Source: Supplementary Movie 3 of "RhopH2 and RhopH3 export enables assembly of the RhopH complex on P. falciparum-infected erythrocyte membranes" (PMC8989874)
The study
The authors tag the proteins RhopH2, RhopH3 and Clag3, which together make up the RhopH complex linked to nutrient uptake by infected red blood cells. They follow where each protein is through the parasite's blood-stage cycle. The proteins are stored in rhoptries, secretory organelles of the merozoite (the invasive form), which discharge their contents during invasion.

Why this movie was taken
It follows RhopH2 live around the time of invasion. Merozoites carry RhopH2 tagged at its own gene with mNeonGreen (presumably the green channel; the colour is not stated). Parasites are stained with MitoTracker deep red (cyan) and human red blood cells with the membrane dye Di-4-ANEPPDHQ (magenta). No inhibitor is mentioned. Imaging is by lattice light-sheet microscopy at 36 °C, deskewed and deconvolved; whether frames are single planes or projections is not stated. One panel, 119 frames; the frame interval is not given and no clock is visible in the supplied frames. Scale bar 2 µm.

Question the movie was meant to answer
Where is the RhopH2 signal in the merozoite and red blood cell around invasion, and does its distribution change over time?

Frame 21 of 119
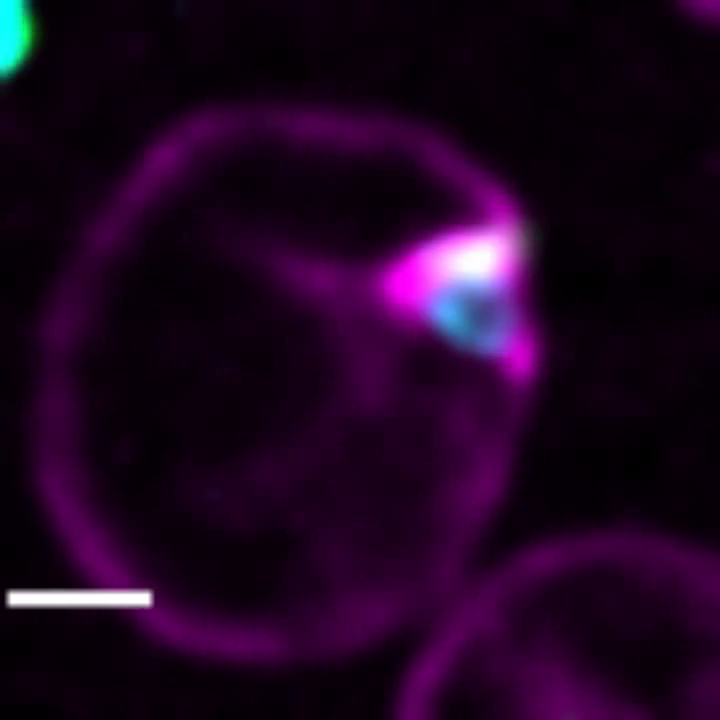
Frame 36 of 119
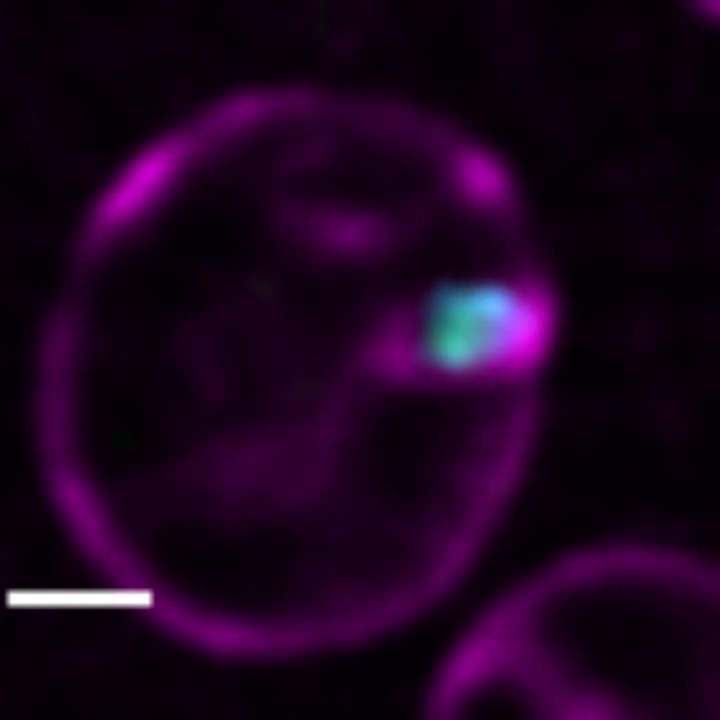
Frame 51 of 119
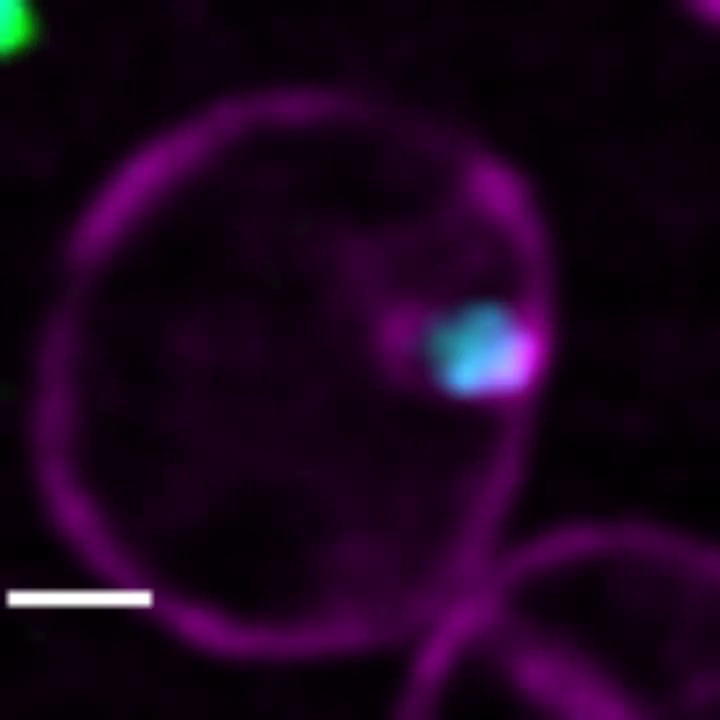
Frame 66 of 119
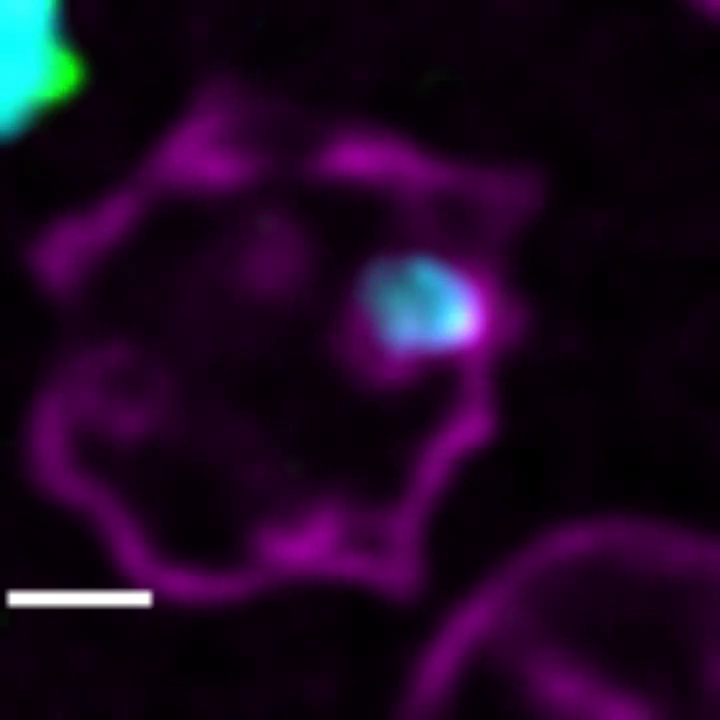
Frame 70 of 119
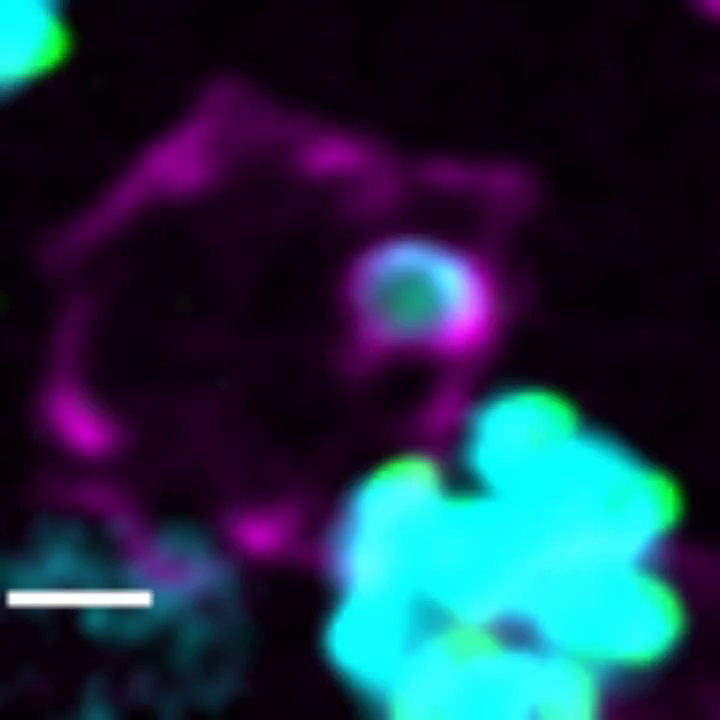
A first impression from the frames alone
A dense membrane patch stays at the surface-facing side of the vacuole to the end of the movie. Seen: Di-4-ANEPPDHQ is thin around most of the vacuole but thick, often saturated, where it faces the host surface. The patch keeps its side while MitoTracker and RhopH2 change position inside. It looks brighter than ordinary host membrane by more than simple doubling would suggest, but saturation prevents measurement. Inference: it may be an unsealed neck, folded excess membrane, secreted rhoptry lipid at the entry scar, or two membranes pressed together. A patch fixed to the host rather than the parasite points to a structure at the entry site.

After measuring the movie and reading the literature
Bright vacuole edge is probably two touching membranes
In one filmed invasion, the side of the malaria parasite's vacuole nearest the red cell surface stays brighter with membrane dye, and late in the movie this is near what two overlapping membranes would give, although an early excess remains unexplained.

The bright side of the new vacuole is real, in one filmed invasion. From frame 18 to the end the dye is brightest where the vacuole faces the host surface. Its direction varies by only 9 degrees (circular SD) in frames 22-67 and 7 degrees in 93-119. MitoTracker and RhopH2 vary by 72 and 89 degrees at first, then by under 30. So the parasite turns while the bright side stays.

What remains untested should come first. No extracellular dye, photobleaching or electron microscopy exists here, so sealing cannot be judged.

Saturation is less of a problem than the first reader thought: only 9 of 98 frames have more than 100 near-clipped pixels. I compared the patch with one host rim plus the vacuole's far wall. The ratio is 1.30 in frames 22-61, 1.48 in 62-69, 1.22 in 74-92 and 1.11 in 93-119. From frame 74 it is 1.25 or less in 36 of 46 measured frames. As a positive control I measured one contact between two red cells in Movie 4, where two membranes are known to touch. It reads 0.90 of the sum of its separate branches, ranging from 0.69 to 1.45 over 14 frames. The late patch is inside that range, though above its median, and more so by peak (1.06 against 0.74). The early patch is higher still. Surplus membrane, a neck, or membrane lying oblique to the section could each do that. The far-wall reading is also poor early, and the uninvaded rim had a spot 2.5 times typical.

Movie 4 helps only partly. Its vacuole lies off the rim soon after entry, and its host-facing side is much brighter once on the rim. On the rim that side exceeds the cell-interior side in 35 of 35 frames, but the lower side in only 20 of 35. A neighbouring cell touches there too. It is consistent with contact causing brightness but is not a clean control.

My reading is that the vacuole stays against the host membrane and, late in the movie, two membranes adding together are probably enough (about 65%). For the early period I give this about 35%. Fixed direction follows if the vacuole stays put while the parasite turns; that step is inference.

The source pictures the bright side in Fig. 2a without comment in the passages read. The nearest known work, PMC8206130, already tracks the parasite twisting inside its vacuole against a bright host domain and reports dye changes in the vacuole membrane. What is left is one event's measurement, so I score it low.

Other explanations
1. Neck or folded surplus membrane at the entry site: about 35% that it adds to frames 22-69, about 15% for 74-119. For: 30-48% early excess, lost after about frame 70; it lies on the entry side. Against: no neck or opening resolved; an oblique membrane would give the same excess; early ratios mostly lie near the top of the control range. In Movie 4 the vacuole is visibly off the rim a few frames after entry (1 event; out-of-plane tether not excluded).
2. Rhoptry lipid or cholesterol/dye-rich domain at the scar: about 10-15%. For: PMC8206130 reports rising dye GP in parasite-associated membrane. Against: that is for the whole region; the far wall here is only about 0.95x the rim late. In the source's example fixed images RON4, the junction marker, is all round the vacuole at the 'complete' stage, not left at one spot (Fig. 2c-e, Supplementary Fig. 4) - a different marker, few images. GP cannot be computed from one emission band.
3. Host domain bright before entry: about 15% as contributor. Rim at upper right was already about 2.5x typical, but it is seen separately above the patch.
4. Dye photoselection: under 5%. Pre-invasion rim integrals at right, left, top, bottom: 2421, 2024, 2350, 2304.
5. Crosstalk: about 5% as main cause. Saturated schizonts read red 24-33 median, 62-87 at the 95th percentile.
6. Oblique or en-face membrane: not excluded, may explain much of the early excess.

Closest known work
Nearest: PMC8206130 (opened; relevant sections read, its figures and movies not seen). Same: lattice light-sheet, same dye, MitoTracker; the parasite twists inside the new vacuole, tracked against a high-intensity host lipid domain (Fig. 1f,g caption); dye GP of parasite-associated membrane rises through and after sealing. Left as new: only a single-event test of the surface-facing patch against two added membranes, with its decline over time.
PMC7723409 (opened for sealing passages): vacuole seals and pinches off by an unknown mechanism; an apparent sealing defect by EM in 4 h mutant rings was as frequent in controls. No live dye patch in the passages read.
PMC8989874 (source, opened): pictures the patch without comment.

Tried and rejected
Ring-template centring failed early, replaced by a green-channel centroid. Time matching to Fig. 2a was only approximate by eye, so no frame interval is used. The red-cyan correlation was dropped: cyan was computed as blue minus red and blue clips. My first report grouped frames 62-69 with the late period; they measure 1.48 and are now counted as early excess. I also first read Movie 4 as a clean contact control; measured, its bright zone is not confined to the host-facing side. Orientation and crosstalk were tested and do not explain the patch.

